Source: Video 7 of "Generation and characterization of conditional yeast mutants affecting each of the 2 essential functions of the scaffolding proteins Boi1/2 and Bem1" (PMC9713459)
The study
The authors tag the yeast scaffolding proteins Boi1, Boi2 and Bem1 with fluorescent proteins, film them in living budding yeast (Saccharomyces cerevisiae), and make conditional mutants to study what they do in polarized growth.

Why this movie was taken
It is part of the comparison of where and when Boi1 and Bem1 localize during the cell cycle, including at the bud neck. The text cites it as dual-color imaging of endogenously tagged Boi1-mNeonGreen and Bem1-mScarlet in otherwise wild-type haploid cells; no drug treatment is described. Three panels: two single channels in grey, then the merge in green and magenta. By the usual convention, left/green should be Boi1 and middle/magenta Bem1, but the frames carry no channel labels. Spinning-disk confocal, 100x objective; the number of planes is not stated for this movie. The printed clock runs from 0 to 26.886 s over 50 frames, about 0.55 s apart. Scale bar 2 µm.

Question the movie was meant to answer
When and where does each of the two proteins appear at the bud neck, and how do their signals compare over time?

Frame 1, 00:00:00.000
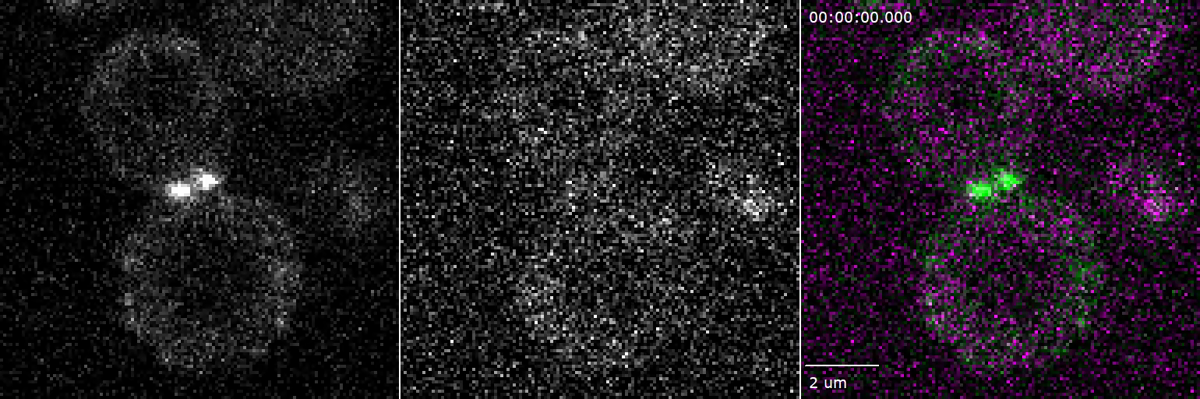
The system is the scaffold machinery that tells a budding yeast cell where to grow. Bem1 links the activator Cdc24 to Cdc42 and so reinforces a polarity site. Boi1 and Boi2, which bind Bem1 and membrane lipids, help secretory vesicles fuse there. From other work, this machinery concentrates at the bud site and growing bud tip, then moves to the mother-bud neck late in the cycle, Bem1 arriving shortly before the actomyosin ring finishes closing, through Boi1/2 (PMC7409549). The movie asks whether Boi1 and Bem1 occupy the neck together, over a window of only 27 s, shorter than the roughly 5 min that closing the division site takes (PMC4884668).

The central cell carries a bud nearly as large as its mother, so it is late in the cycle, probably near cytokinesis. Taking the channels by convention, Boi1 is already concentrated at the neck as two spots about 0.7 µm apart across the mother-bud axis, as expected for a ring or collar cut in optical section. Fainter Boi1 remains around both cell bodies, and no bright patch marks either distal pole. Bem1 is faint and noisy here but already exceeds the cytoplasm on both sides where Boi1 sits, so a small neck pool is probably present from the start. A small neighbouring profile, little over 2 µm across and possibly a bud whose mother lies out of plane, holds a much stronger Bem1 patch with weaker Boi1, probably a polarity site.

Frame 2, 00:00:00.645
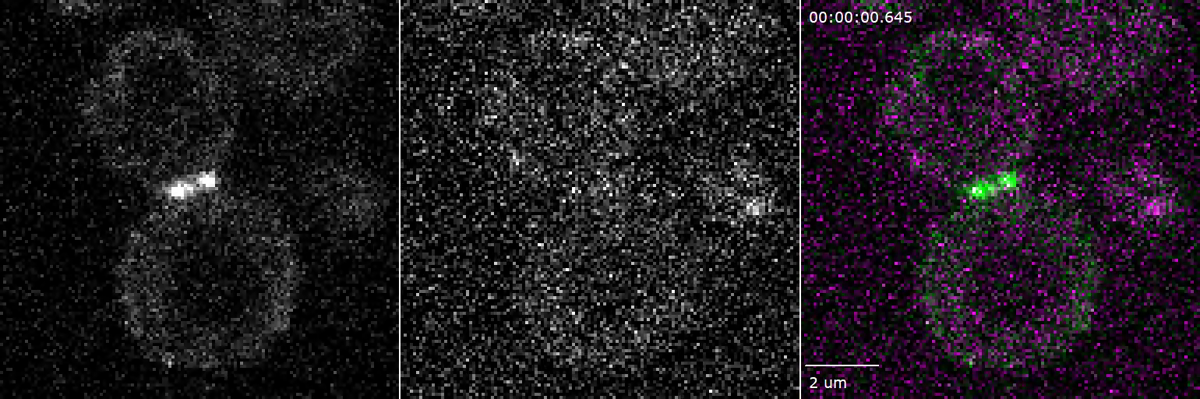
The Boi1 assembly at the neck holds its place over this 0.6 s, so it is a standing structure and not a transient cluster such as a single vesicle arriving. The two spots keep their brightness and spacing, and the gap between them is no fuller than before, so there is no sign of a ring closing. Individual Boi1 molecules could still be exchanging with the fainter pool around the cell bodies, since steady total signal cannot reveal turnover; in other work, bleached Boi1 at the neck recovers half its signal in about 12 s (PMC7409549).

Bem1 again exceeds the surrounding cytoplasm where Boi1 is concentrated, though it is too noisy to show a shape. The Bem1 patch in the neighbouring profile persists. Seeing that patch twice makes it a real cluster, and it stands out far more from the noise than the Bem1 at this neck, at least in this plane.

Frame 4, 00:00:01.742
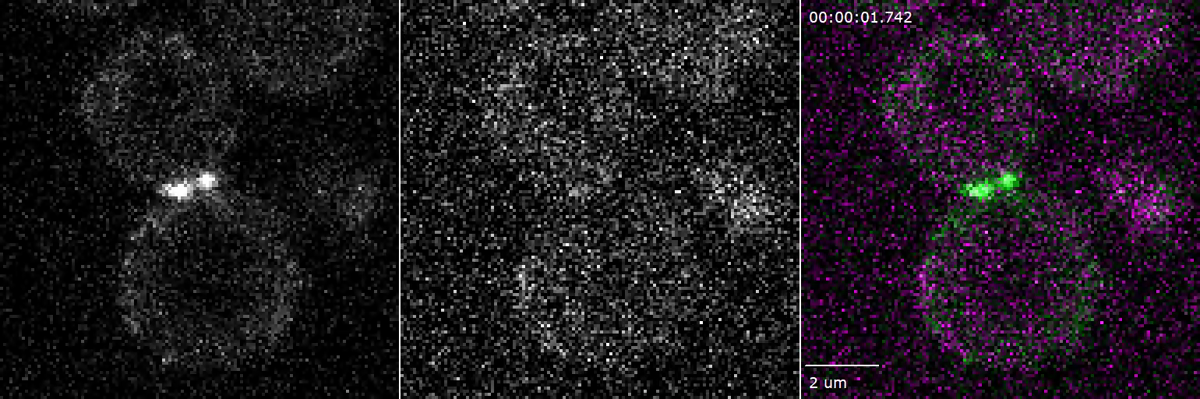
Boi1 stays anchored at the mother-bud neck, with both spots in the same place and about as far apart over another 1.1 s. The dip between them keeps a similar depth, within small frame-to-frame flicker, so nothing points to ring closure. From other work, closing the yeast division site takes about 5 min (PMC4884668), so little narrowing is expected here. The faint Boi1 around both cell bodies also persists, so the neck pool coexists with a weaker one outside it.

Bem1 remains above the cytoplasm at the neck and now looks like a faint cluster roughly over one of the Boi1 spots. The overall neck signal is no higher than before, so this is a change in how few photons are scattered, or a small shift of molecules, and not new recruitment. Overlap with Boi1 would fit Bem1 held there through Boi1 but cannot show binding. The neighbour's Bem1 patch persists but looks more diffuse, which may be noise or slight defocus rather than dispersal.

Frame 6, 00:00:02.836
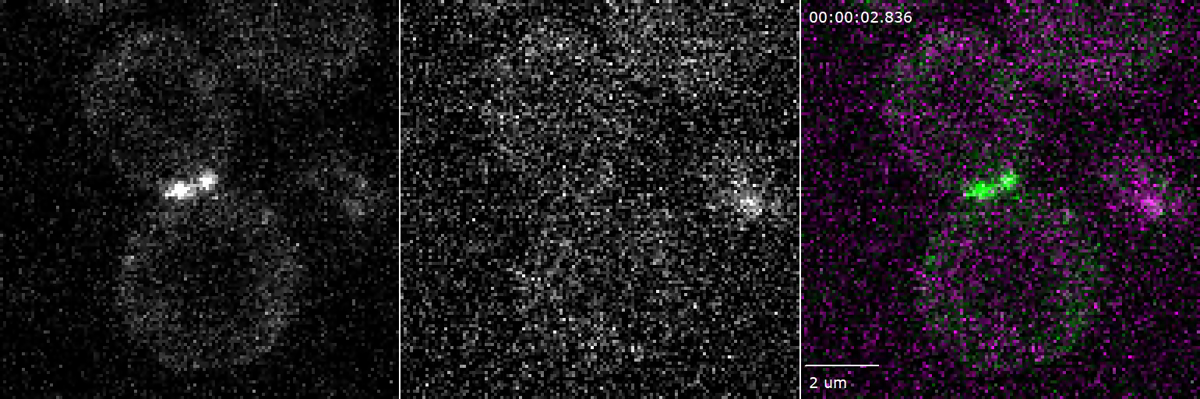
Bem1 at the neck dims briefly while Boi1 stays locked at the same two spots. At 2.3 s Bem1 falls into the range of ordinary cytoplasm, then by 2.8 s it is again weakly above it, though diffuse. A single dim frame from so faint a pool is probably photon noise: in other work Bem1 at the bud cortex turns over with a half-time near 9 s (PMC7409549), slow for leaving and returning within half a second. Boi1's steadiness does not depend on the dip. That agrees with other work, where Nba1 and Fir1 anchor Boi1 at the neck through its SH3 domain, Boi1 in turn holds Bem1 there, and Boi1 that cannot bind Bem1 turns over at the neck as usual (PMC7409549).

The neighbour's Bem1 patch is compact again, so its diffuse look earlier was noise or focus, not dispersal. A weak Boi1 signal recurs over the same side of that small profile, which suggests that the two scaffolds share that site with Bem1 the more conspicuous, the reverse of the neck. Because the channels differ in brightness and noise, this contrast does not give their molecular ratio.

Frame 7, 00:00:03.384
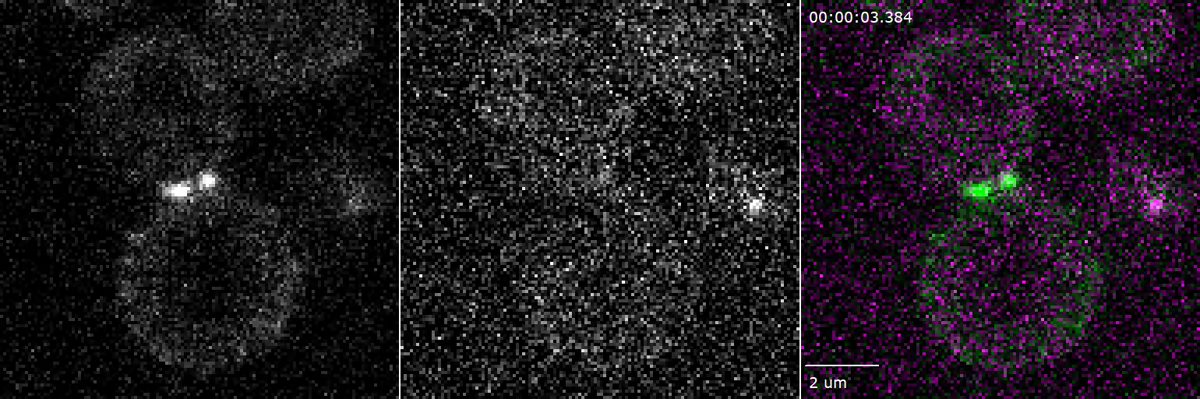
Boi1 remains held at the neck, its two spots unchanged in position and spacing. The gap between them is at its deepest so far, which is the opposite of filling in, and there is no sign of ring narrowing or Boi1 loss.

Bem1 again shows an excess close to one Boi1 spot, the one on the side facing the neighbouring profile, and as a whole the neck stays above the cytoplasm. This supports a small standing neck pool of Bem1, perhaps held through Boi1. An equally faint cluster appears at the bud's edge, away from the Boi1 spots, so the exact place where Bem1 looks brightest in one frame carries little weight.

The neighbour's Bem1 patch looks tighter, with weak Boi1 still over it. That patch has varied between compact and diffuse before, so this does not show new Bem1 clustering.

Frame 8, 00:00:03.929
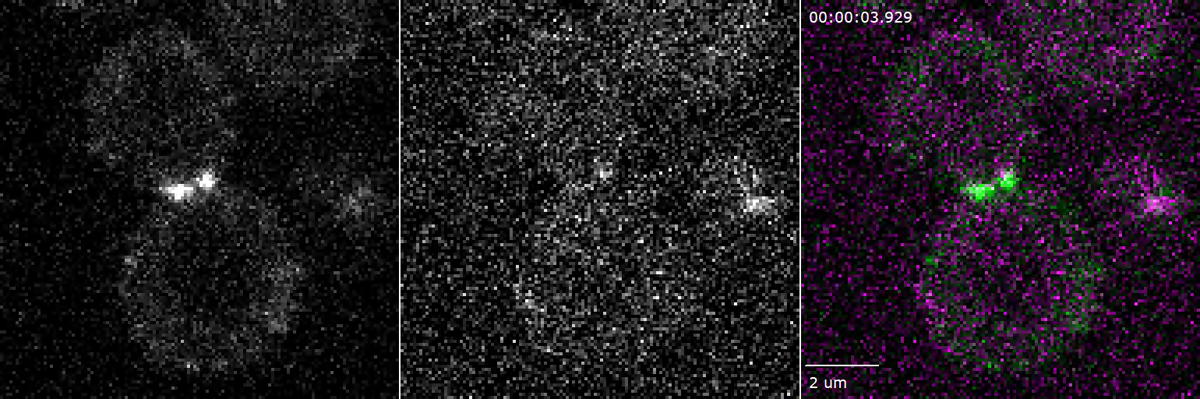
Bem1 very probably occupies this neck, as a small pool alongside the much more conspicuous Boi1. It now gives its clearest cluster so far, lying over, or just beside, the Boi1 spot facing the neighbouring profile. A fainter row of Bem1 signal continues toward the other Boi1 spot. A neck signal above the cytoplasm in nearly every frame so far is hard to explain by noise, although where within the neck it looks brightest may still be chance. A few Bem1 molecules might be held there through Boi1, but overlap cannot show binding, and one brighter cluster does not establish a rise in recruitment, since the neck as a whole carries no more Bem1 than at the start.

Boi1 itself keeps the same two spots and spacing, with no sign of narrowing. The neighbour's Bem1 patch looks broader and slightly elongated, still with weak Boi1 over it, within the variation already seen.

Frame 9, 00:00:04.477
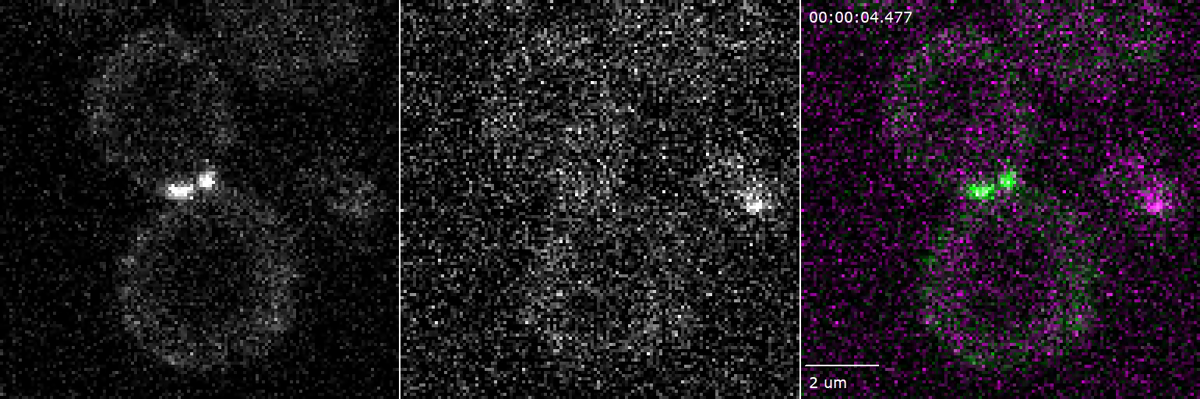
Bem1 keeps its presence at this neck but not its compact shape: the cluster beside the Boi1 spot facing the neighbour loosens within about half a second into a broad, weak excess around the neck, with a few brighter pixels nearer the other Boi1 spot. Summed over the whole neck, Bem1 is as high as before, so the pool has not left; only its apparent distribution has changed. That could be molecules rearranging along the Boi1 assembly, but with so few photons the same steady pool would look different from frame to frame. It does not show Bem1 moving from one spot to the other.

Boi1 stays fixed at the same two spots with the same spacing. The faint Boi1 around the cell bodies also persists. The neighbour's Bem1 patch is compact and bright again.

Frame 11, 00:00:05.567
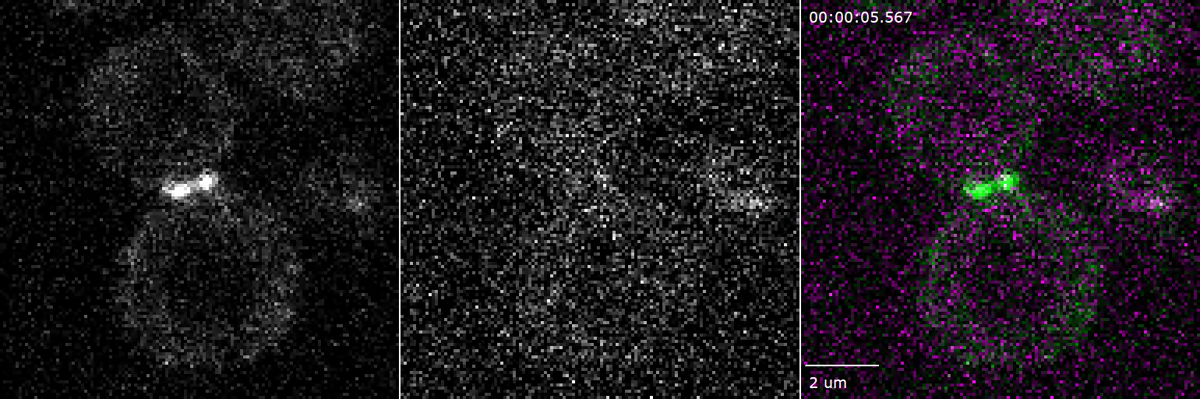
Bem1 stays weakly above the cytoplasm at the neck, most visibly over, or just beside, the Boi1 spot facing the neighbouring profile, at 5.0 s and more faintly at 5.6 s. Its repeated appearance at this one place favours a sparse, standing neck pool, with each single view still close to the noise.

Boi1 keeps both spots, now joined by a somewhat fuller bridge than in the first 5 s. This fits a standing ring or collar and gives no sign of constriction, since its outer ends stay put.

The neighbour's Bem1 patch stays bright through 5.0 s, then dims and spreads by 5.6 s while its weak Boi1 signal remains. Some Bem1 could have exchanged away, but Bem1 contrast looks poorer across the cells too, and this patch has recovered from similar dips before. A fainter Bem1 band extends from the patch toward the central cell, so Bem1 may line a wider stretch of that small profile's cortex than the bright core.

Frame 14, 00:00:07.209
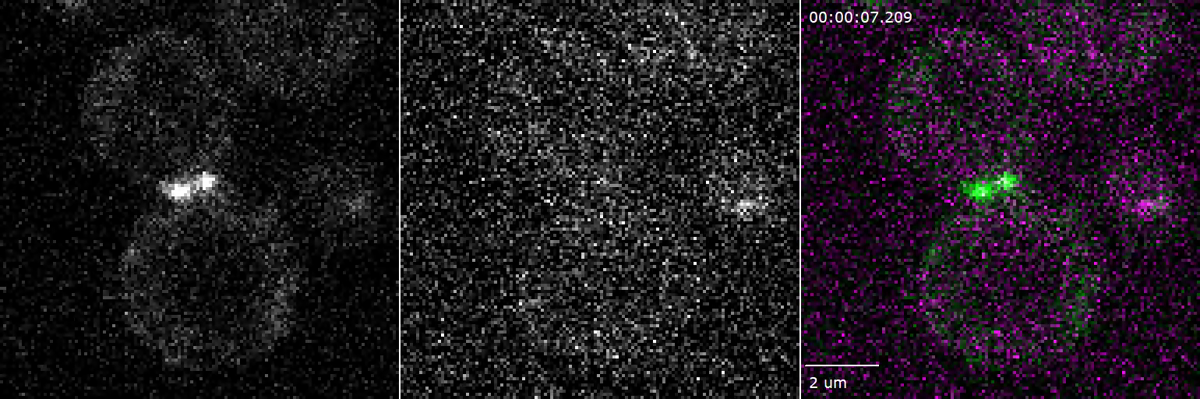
Bem1 occupies the same structure as Boi1 at this neck. At 6.1 s it gives its strongest neck signal so far, a short band following the line of both Boi1 spots and not only the one facing the neighbouring profile. By 6.7 s what stands out is again beside that neighbour-facing spot, and by 7.2 s a weak, diffuse excess remains, still above the cytoplasm. A band that matches the Boi1 assembly is harder to get from noise than a single cluster, so it strengthens the case for a sparse Bem1 pool along the collar. The quick changes in its brightness are more likely few photons than molecules coming and going, and they show neither timed recruitment nor direct binding to Boi1.

Boi1 keeps both spots and their spacing; the bridge between them is fuller at 6.1 and 6.7 s, then thins slightly.

The neighbour's Bem1 patch is compact again by 6.7 s and remains so, making its 5.6 s dimming a reversible fluctuation, not lasting loss of Bem1. Weak Boi1 persists there.

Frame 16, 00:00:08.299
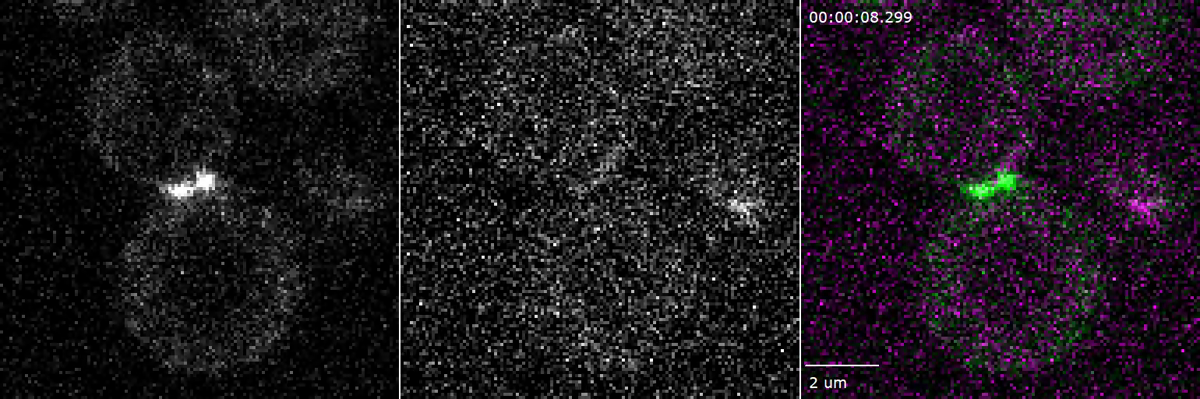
Bem1 stays at this neck but changes its apparent shape. At 7.8 s a compact Bem1 cluster sits over the Boi1 spot facing the neighbouring profile, the place where it has recurred. By 8.3 s Bem1 instead forms a faint oblique streak, from the neck past that spot and along the adjoining edge of the bud. Bem1 may therefore also sit on bud cortex beside the neck, perhaps through Cdc24, Cdc42 or membrane lipids and not only through Boi1. However, streaks about as strong turn up by chance elsewhere in this cell, so a single frame does not establish such a pool, still less Bem1 spreading along the membrane. Summed over the neck itself, Bem1 is a little lower than at 6.1 s but still above the cytoplasm.

Boi1 keeps the same span, and the bridge between its spots fills and then thins again, so its scaffold holds without narrowing. The neighbour's Bem1 patch stays compact, while the weak Boi1 there looks more diffuse at 8.3 s, within flicker.

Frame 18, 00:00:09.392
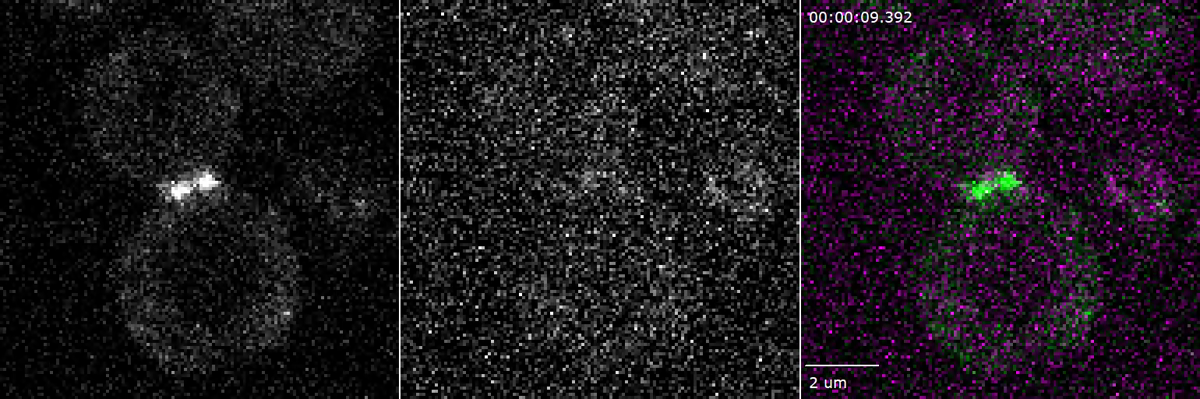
Bem1 remains sparsely present at this neck, while its cluster in the neighbouring profile loosens. At 8.8 s a Bem1 excess lies over the Boi1 spot facing that neighbour; by 9.4 s the clearest excess lies between the two Boi1 spots. This again fits a small Bem1 pool along the Boi1 assembly, but not a molecule tracked from one place to the next. The streak along the bud edge does not persist as a coherent line, so Bem1 on the cortex beside the neck gains no support.

The neighbour's Bem1 patch broadens at 8.8 s and loses its bright core by 9.4 s, leaving a wider, patchy signal around the small profile. Bem1 could be redistributing within that polarity site, though noise or local defocus could also do this, and similar dimming reversed after 5.6 s. Weak Boi1 is still on the side where the core was. Boi1 remains sharply held at the central neck, with its spacing unchanged, so a large focus shift of the central cell is unlikely.

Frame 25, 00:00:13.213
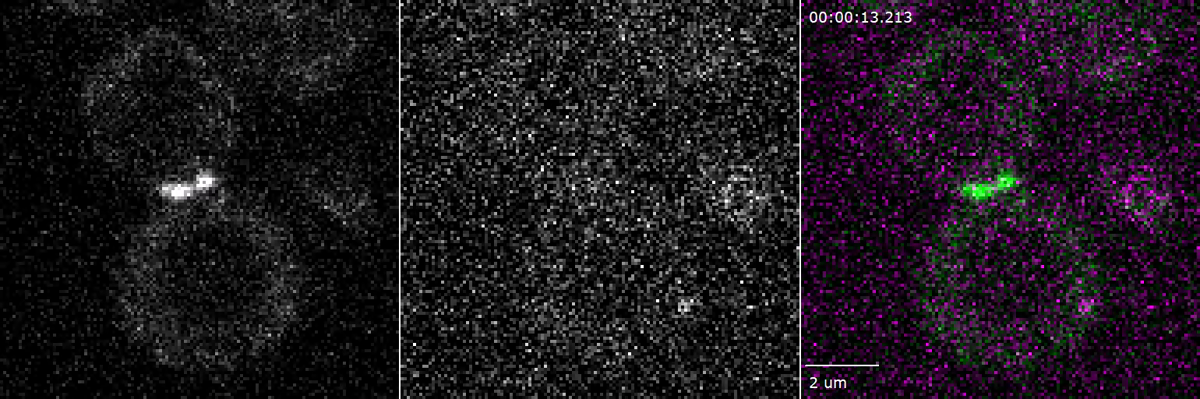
Bem1 briefly gathers at a new place: at 13.2 s a compact cluster, about as small as the microscope can resolve, appears on the side cortex of the larger cell body, presumably the mother, well away from the neck. It was absent half a second earlier and is the strongest single Bem1 cluster yet seen in this cell outside the neck. Bem1 may be clustering briefly on the membrane or riding on a passing vesicle, though slightly weaker one-frame clusters have occurred elsewhere. Boi1 shows no matching spot above its weak rim, and a single frame cannot establish a new polarity site.

At the neck, Bem1 dims into the cytoplasmic range at 10.5 s, forms a short row over the neighbour-facing Boi1 spot at 12.1 s, and dims again at 12.7 s. With signal present in the frames between, this fits a sparse pool near its detection limit. Boi1 keeps its two spots and spacing throughout.

The neighbour's Bem1 returns to a compact core only once, at 11.6 s. Otherwise it is spread as a patchy ring around the small profile, still so at 13.2 s, and the weak Boi1 there has also lost its compact patch. The loosening seen at 9.4 s was therefore more than one frame's flicker: this site has become less focused, or a different level of it is now in view.

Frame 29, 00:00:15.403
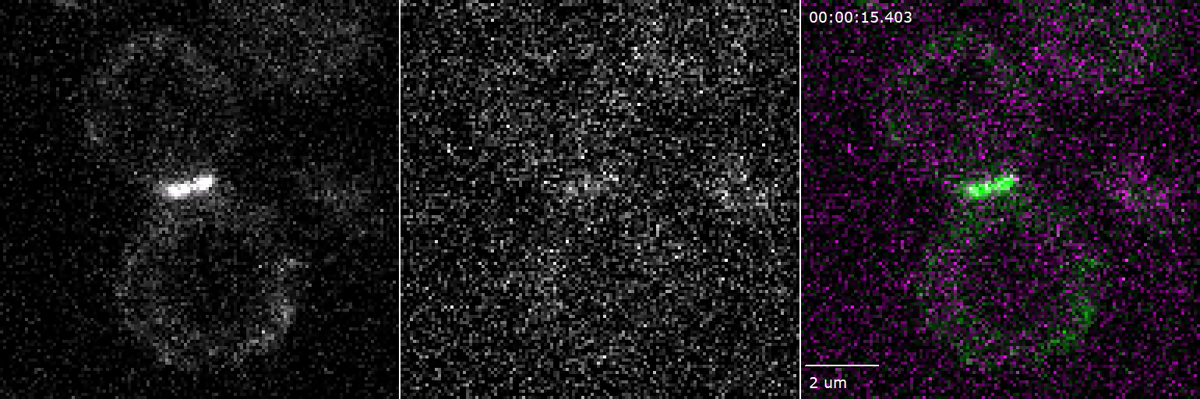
Bem1 now follows the Boi1 assembly across most of the neck, in the clearest such band so far. At 13.8 s its excess is compact over the neighbour-facing Boi1 spot. It then turns more diffuse while staying above the cytoplasm, and by 15.4 s it forms a short band with the same length and tilt as the Boi1 bar. That match is hard to get from noise, so the sparse Bem1 pool lies along the whole collar and not at one spot. Few photons from a steady pool would explain why its outline shows only intermittently; some exchange with the cytoplasm is also possible.

Boi1 keeps its span; its bridge is fuller at 14.9 and 15.4 s than in the first seconds, with no narrowing.

The Bem1 cluster on the mother's side cortex is gone by 13.8 s, so it was no lasting polarity site. The weak Boi1 rim looks slightly brighter along that side at 13.8 and 15.4 s, possibly a local cortical enrichment, but nothing links it to the Bem1 cluster. The neighbour's Bem1 persists without a bright core, spread over most of the small profile.

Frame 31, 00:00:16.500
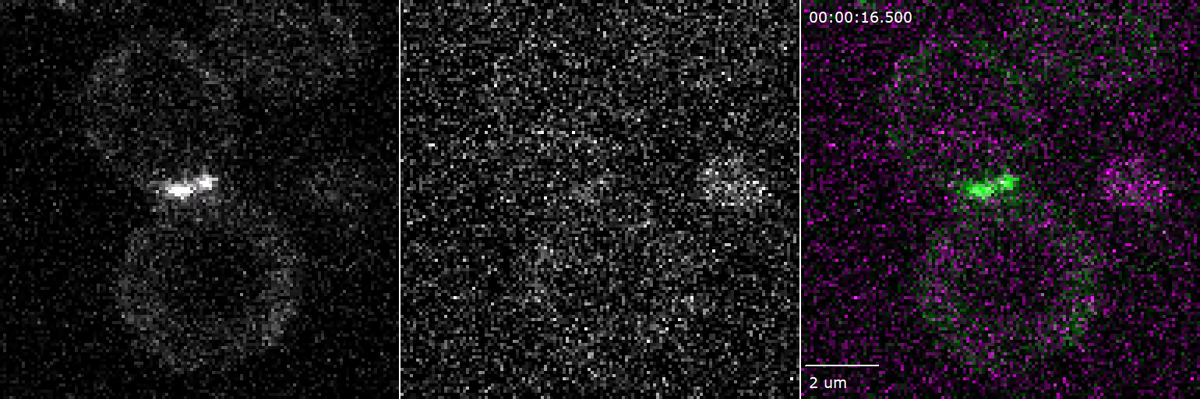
Bem1's band along the neck loses its outline within about half a second, while the neck stays above the cytoplasm. At 15.95 s only scattered Bem1 pixels mark it. At 16.5 s an excess is clearer between the Boi1 spots and toward the neighbour-facing one, with a similar tilt to the Boi1 bar. Photon noise on a sparse, standing pool is the simplest reading, since the total falls only back to its usual level.

Boi1 keeps its position and span. The dip between its spots deepens somewhat by 16.5 s, though not to its depth in the first 5 s. Boi1 along the mother's side cortex is less conspicuous in these two frames, so nothing yet shows a lasting local enrichment.

The neighbour's Bem1 becomes dense and rounded, nearly 2 µm across, with only weak Boi1 there, and its brightest part is now on the side facing the central cell rather than on the far side where the first patch lay. Bem1 may have redistributed along the cortex of that small profile, or another level of it may have come into view.

